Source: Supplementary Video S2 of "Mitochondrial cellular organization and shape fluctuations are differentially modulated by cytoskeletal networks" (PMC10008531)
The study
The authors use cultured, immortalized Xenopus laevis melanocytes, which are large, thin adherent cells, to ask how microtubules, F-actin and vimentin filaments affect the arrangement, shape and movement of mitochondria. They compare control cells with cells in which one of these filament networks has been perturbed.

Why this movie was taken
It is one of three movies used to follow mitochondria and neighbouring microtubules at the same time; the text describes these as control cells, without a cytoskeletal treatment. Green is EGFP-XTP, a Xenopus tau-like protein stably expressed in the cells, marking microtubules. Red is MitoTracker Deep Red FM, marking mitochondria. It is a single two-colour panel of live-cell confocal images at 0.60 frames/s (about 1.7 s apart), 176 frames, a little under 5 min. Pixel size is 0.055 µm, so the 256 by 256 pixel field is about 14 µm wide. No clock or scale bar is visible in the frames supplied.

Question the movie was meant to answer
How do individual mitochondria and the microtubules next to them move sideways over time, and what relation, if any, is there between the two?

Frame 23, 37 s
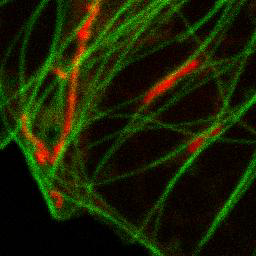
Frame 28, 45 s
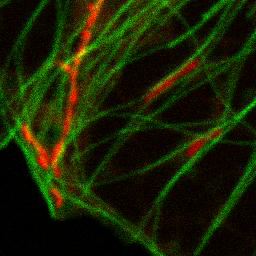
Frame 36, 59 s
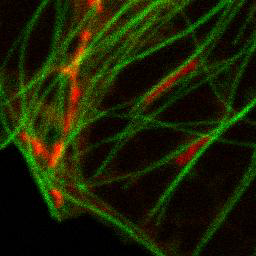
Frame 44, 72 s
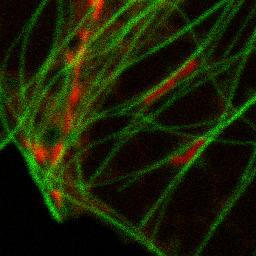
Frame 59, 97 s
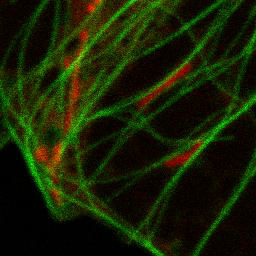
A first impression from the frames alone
Microtubule loss repeatedly stops, and regrowth restarts, at the fork where the mitochondrion sits. Seen: the outer span loses signal from the margin inward in several rounds (about 27-37, 65-72, 145-155 and 210-230 s) and refills outward from the fork between rounds. The bundle inward of the fork never disappears. Known: rescue is favoured by MAPs, stable lattice patches, crossings and bundle partners. Inference: the fork acts as a local rescue or stabilizing site. The mitochondrion wedged there could contribute, so influence might run from organelle to microtubule as well as the reverse. A simpler explanation is that the inner span contains more, longer-lived microtubules and the mitochondrion only happens to stop there.

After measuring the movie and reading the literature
Microtubules repeatedly shrink and regrow beside a mitochondrion
In one bundle of one frog pigment cell, microtubules near the cell edge shrink and regrow several times, and three of about six turning points lie beside a parked mitochondrion; since others lie elsewhere and a neighbouring bundle without a mitochondrion also shows regrowth, there is no evidence that the mitochondrion causes it.

The decisive tests could not be run: rescue positions at many forks with and without mitochondria, and a plus-end label. The one statistic available, clustering, came out not significant. What follows is one bundle in one cell.

The first reader saw microtubule signal on the outer part of a bundle vanish from the cell margin inward and refill from a fork where a mitochondrion sat. Kymographs along the straightened bundle show this is real: several rounds of inward loss and four main outward growth fronts. Growth is 5.6-8.8 um/min and shrinkage, where it can be fitted, 14-28 um/min, normal for microtubule ends. Drift is at most 2 pixels, and bleaching or focus cannot make fronts travelling both ways.

The position was overstated. The fork apex is near 2.7 um and the parked mitochondrion spans 2.8-4.8 um. None of six turn-rounds is at the apex. Three (4.0, 4.3-4.7 and 5.0 um) lie beside or just beyond the organelle's outer half. Three lie further out: 5.8 um, when the mitochondrion was about 2 um away, and two short ones near 7.3 and 7.6 um. One front shrank past the whole mitochondrion, and about a quarter of the signal beside it was lost and did not recover. One of the three near events may be a tip arriving from inside the bundle; close views do not settle it.

Clustering this tight arises by chance in 6-11% of trials, or about 20% with the two short events (hand calculation). In the neighbouring mitochondrion-free bundle, growth begins at scattered positions, with one clean turn-round and one possible. That shows a mitochondrion is not required; it is too little to compare frequencies. S1 and S3 were too dense to test.

Ordinary dynamic instability of several microtubules, on a thicker inner bundle, explains what is seen. Bundle cross-linking favours rescue in vitro, simulations give few-um excursions from the edge, and lattice repair sites are accepted rescue sites. A faint green patch near 3.7 um is another unidentified candidate, though its position differs in early frames. For the other side: three near turn-rounds and a pause of about 20 s at the organelle's outer end leave a weak bias possible. Cause is untested.

The paper does not analyse rescue; it uses this movie for sideways motion of the other mitochondrion. In yeast, mitochondrial attachment changes microtubule stability, so the idea has precedent, but this movie does not support it.

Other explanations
1. Local stabilisation by bundle partners, tau-like XTP or a stable lattice patch, without the mitochondrion (about 35% as a contributing bias; compatible with the main explanation). For: MAP65 cross-linking raises rescue in vitro. Against: 0 of 6 turn-rounds at the apex. Untested.

2. A static patch on the bundle (about 10%). For: a faint fuzzy green patch beside it reads s 3.7-3.8 um in all 5 windows from frame 44 to 168. Against: it reads s 4.6 in frames 25-35 and is not the peak in frames 8-18, so it is not shown fixed throughout; turn-rounds lie 0.3-1.3 um beyond it; identity unknown.

3. The mitochondrion causes rescue (about 4%). For: 3 of 6 turn-rounds and one pause near it. Against: 3 of 6 elsewhere, 1 front passing it with no regrowth, 1 of the 3 possibly not a rescue, a turn-round in a mitochondrion-free bundle, p 0.06-0.2.

4. Reverse: the mitochondrion stops where microtubules persist (about 25%, compatible with the main explanation). It moved in over frames 1-45 and stayed. Untested.

5. Artefact of drift, focus or bleaching (under 3%): fronts travelling both ways rule it out for the main events.

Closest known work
Nearest opened: PMC10112971 (passages), fission yeast. Altering mitochondrial attachment changes microtubule depolymerisation rate and elongation time. Same: possible organelle-to-microtubule influence. Differs: genetics, yeast, no local rescue site. What would be left as new is a local rescue zone at a mitochondrion in an animal cell, which this movie does not show.

PMC3578873 (passages): MAP65 bundling raises rescue and limits depolymerisation in vitro. Same: rescue within bundles without mitochondria. Differs: in vitro, plant protein.

PMC5962052 (passages): simulated microtubules undergo catastrophe at the boundary and, with frequent rescue, rarely shorten more than 5 um. Same: repeated few-um excursions from the margin. Differs: simulation, no mitochondria.

PMC10022682 (passages): review stating that GTP-tubulin islands at repair sites can serve as rescue sites. Differs: no mitochondria.

Title/abstract only: PMC3260198, islands induce rescue in vitro; PMC4995097, cortical stabilisation at focal adhesions.

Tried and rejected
Rescue at the fork apex: 0 of 6. "The inner bundle never loses microtubules": rejected by the frame 145-148 front. Significant clustering: not found (p 0.06-0.11; about 0.2 with the short outer events). Cross-movie test in S1 and S3: bundles too dense, no evidence either way. Automatic fronts in the bright inner bundle or during bending gave unusable slopes and were not counted.

